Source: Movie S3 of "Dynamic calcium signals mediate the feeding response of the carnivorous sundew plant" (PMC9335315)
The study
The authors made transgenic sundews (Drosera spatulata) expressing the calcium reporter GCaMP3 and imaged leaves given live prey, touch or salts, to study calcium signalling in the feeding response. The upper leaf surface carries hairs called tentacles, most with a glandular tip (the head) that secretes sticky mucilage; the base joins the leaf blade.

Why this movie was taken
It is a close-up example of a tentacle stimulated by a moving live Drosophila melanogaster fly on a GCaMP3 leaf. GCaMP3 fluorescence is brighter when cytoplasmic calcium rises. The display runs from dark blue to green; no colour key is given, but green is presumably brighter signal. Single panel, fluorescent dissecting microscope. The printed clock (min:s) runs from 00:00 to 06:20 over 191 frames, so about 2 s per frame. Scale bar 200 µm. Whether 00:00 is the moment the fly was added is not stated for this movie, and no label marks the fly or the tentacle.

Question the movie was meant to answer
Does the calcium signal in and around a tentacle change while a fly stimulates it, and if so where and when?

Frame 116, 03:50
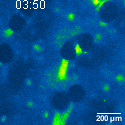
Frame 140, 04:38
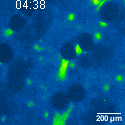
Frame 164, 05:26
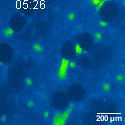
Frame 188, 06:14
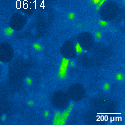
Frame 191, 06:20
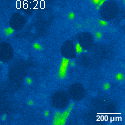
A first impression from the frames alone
A second calcium episode in tissue that has already fired once. Frames: the blade here is crossed by a front at about 04:00-04:38 and returns near rest. From about 05:46-05:50 it brightens again as a diffuse band some 450 µm long, rising almost together along its length with a slight lead at the side-edge end. The side-edge gland, which first peaks around 04:08-04:20 and dims by about 05:04-05:36, brightens again from about 05:58. No tentacle stalk in view rises beforehand. Both the blade and the gland therefore respond again roughly 1.5-2 min after their first response. Inference: the tissue has recovered excitability by then, and may re-fire on its own, be driven from glands that responded earlier, or receive a new front from outside the field. A near-synchronous band differs from the ring-shaped first fronts, so another carrier or a broad front arriving side-on is possible. Two events cannot establish an oscillation.

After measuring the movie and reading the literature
Leaf calcium waves are followed by a second
In two movies of sundew leaves with a fly, part of the leaf surface that had already carried a slow calcium wave brightened again about two to two and a half minutes later, and in one of them this second signal retraced the first wave.

What is untested comes first: no unstimulated leaf, no view of the source tentacle bases or beyond the field, and S3 ends before the second episode is over. The cause is therefore open.

A fly on a sundew leaf makes tentacle stalks brighten, and slow calcium waves spread over the blade from their bases. The first reader noticed that one strip of blade, and a small gland at the side edge, light up a second time late in the movie. They do. The strip's first wave peaks at about 3:54-4:22 and fades by about 5:00. From about 5:32 it rises again, by 14 units against a quiet-period scatter of about 1, while five dark tentacle heads change by no more than 1. Fly glow, display change and bleaching do not explain this. A small leaf jump comes after the earliest onset. The gland goes from 76 to 48 and back to 76. No visible stalk rises beforehand.

Two details need correcting. The strip starts at the side-edge end and becomes nearly simultaneous only further in. Where the second peak can be timed, at eight points, it follows the first by 140-166 s. The late glow at the left is probably a first arrival.

Movie S4 is the one other movie able to test a repeat. There 217 of 386 once-fired blade points show a second peak, about a quarter as high, with median lag 114 s. Its timing follows the first wave from place to place (rho 0.89, slope 1.19; random lags give at most 0.67), in the same direction in three areas and at equal or lower speed. Difference maps show moving fronts. 

Against a general echo: 169 of 386 S4 points lack it; in S3 only 72 of 493 points show a second rise, 64 of them unfinished, and eight completed points cannot test whether it retraces the first wave. The S3 second rise is locally as strong as the first and has a different fine pattern, and it enters where a hidden source fired earlier. A fresh outside wave is thus a serious rival in S3. In S4, weak relaunch by the source remains possible: small stalk bumps exist.

The paper describes slow waves in the plural and relates them to blade voltage oscillations, but does not report or plot a second passage; Fig. 1B stops at 3 min. A later paper attributes that oscillation to waves from individual tentacles. This is a new, measured case of a known kind, in two leaf fields.

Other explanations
1. Fresh wave from another tentacle outside the S3 field (about 0.45 for S3). For: the strip begins at the side edge; a hidden source there sent a ring at about 2:10-3:20; tentacles also fire late in S4 (left stalk peaking about 4:50, bottom stalk about 5:30). Against as a general account: in S4 the second fronts keep the first wave's direction; the left-hand second wave runs leftwards, toward the left stalk rather than away from it. But the large late peak at S4 (16,52), about 356 s, probably is left-stalk driven.
2. The same source fires again weakly (about 0.35 for S4). For: S4 top stalk has small bumps at 154 and 202 s (prominence 3 and 5 against 214), and single edge pixels at stalks (62,58) and (122,104) have bumps of 14 and 9 near 266-270 s. Against: averaged centre and right stalks have one peak only.
3. Returning fly glow (about 0.03): in the first 34 s glow lifts the heads too; late it does not.
4. Focus or movement (about 0.05): the 0.4 px jump follows the earliest onset; the strip survives registration.
5. Display change, bleaching, compression (below 0.02): S3 heads and control blade c1 are flat. S4 heads drift slowly by up to about 8 units but without a position-dependent second peak.
6. First arrival mistaken for a repeat: about 0.03 for the strip, which had clearly fired. The S3 left-side late glow at x 20-32 probably is first arrival.

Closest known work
Nearest opened: PMC10181276 (keyword passages). It says contact with inner tentacles triggers oscillation of trap-tissue membrane potential, which 'probably represents Ca2+ waves from individual tentacles', citing the source. Same: repeated activity of the blade, already attributed to calcium waves. Differs: no calcium imaging, no same-place repeat, lag or path.
PMC9335315 (source, opened): same movies and slow waves; second wave neither described nor plotted.
PMC8904797 (opened at passages): Arabidopsis trichomes launch concentric GCaMP3 waves at 1.0 µm/s; oscillation in trichome skirt cells is cited. No second wave over the same leaf cells in the passages read.
PMC10286661 (abstract opening only): biphasic calcium signature to extracellular ATP in Arabidopsis root. PMC12944216 (abstract opening only): chitin-induced calcium oscillations in moss.
Left as new: the measured same-place second wave in S4, its lag, amplitude and retraced path, and a partial second response in S3. The original Drosera electrophysiology papers could not be opened.

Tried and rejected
Haze, bleaching and global brightness: rejected by dark heads and control blade. Drift: measured and registered; jump after the earliest onset. First block-based double-peak detector discarded because text, scale bar and edges contaminated it; replaced by masked blade points. Lag-window correlation could be built in by the search, so repeated window-free and against a surrogate; the 386 points are smoothed neighbours, so their p value is not used. S2 glands: 60 of 124 in the lower left have two or more peaks after about 3 min, median interval 156 s, but neighbouring tentacles, fly movement and 8-s sampling confound them; not counted. S3 strip speed and S3 t2-on-t1 slope: too few points. Texture match between the two S3 episodes: failed (r 0.10-0.18). Two events per site do not establish a period.

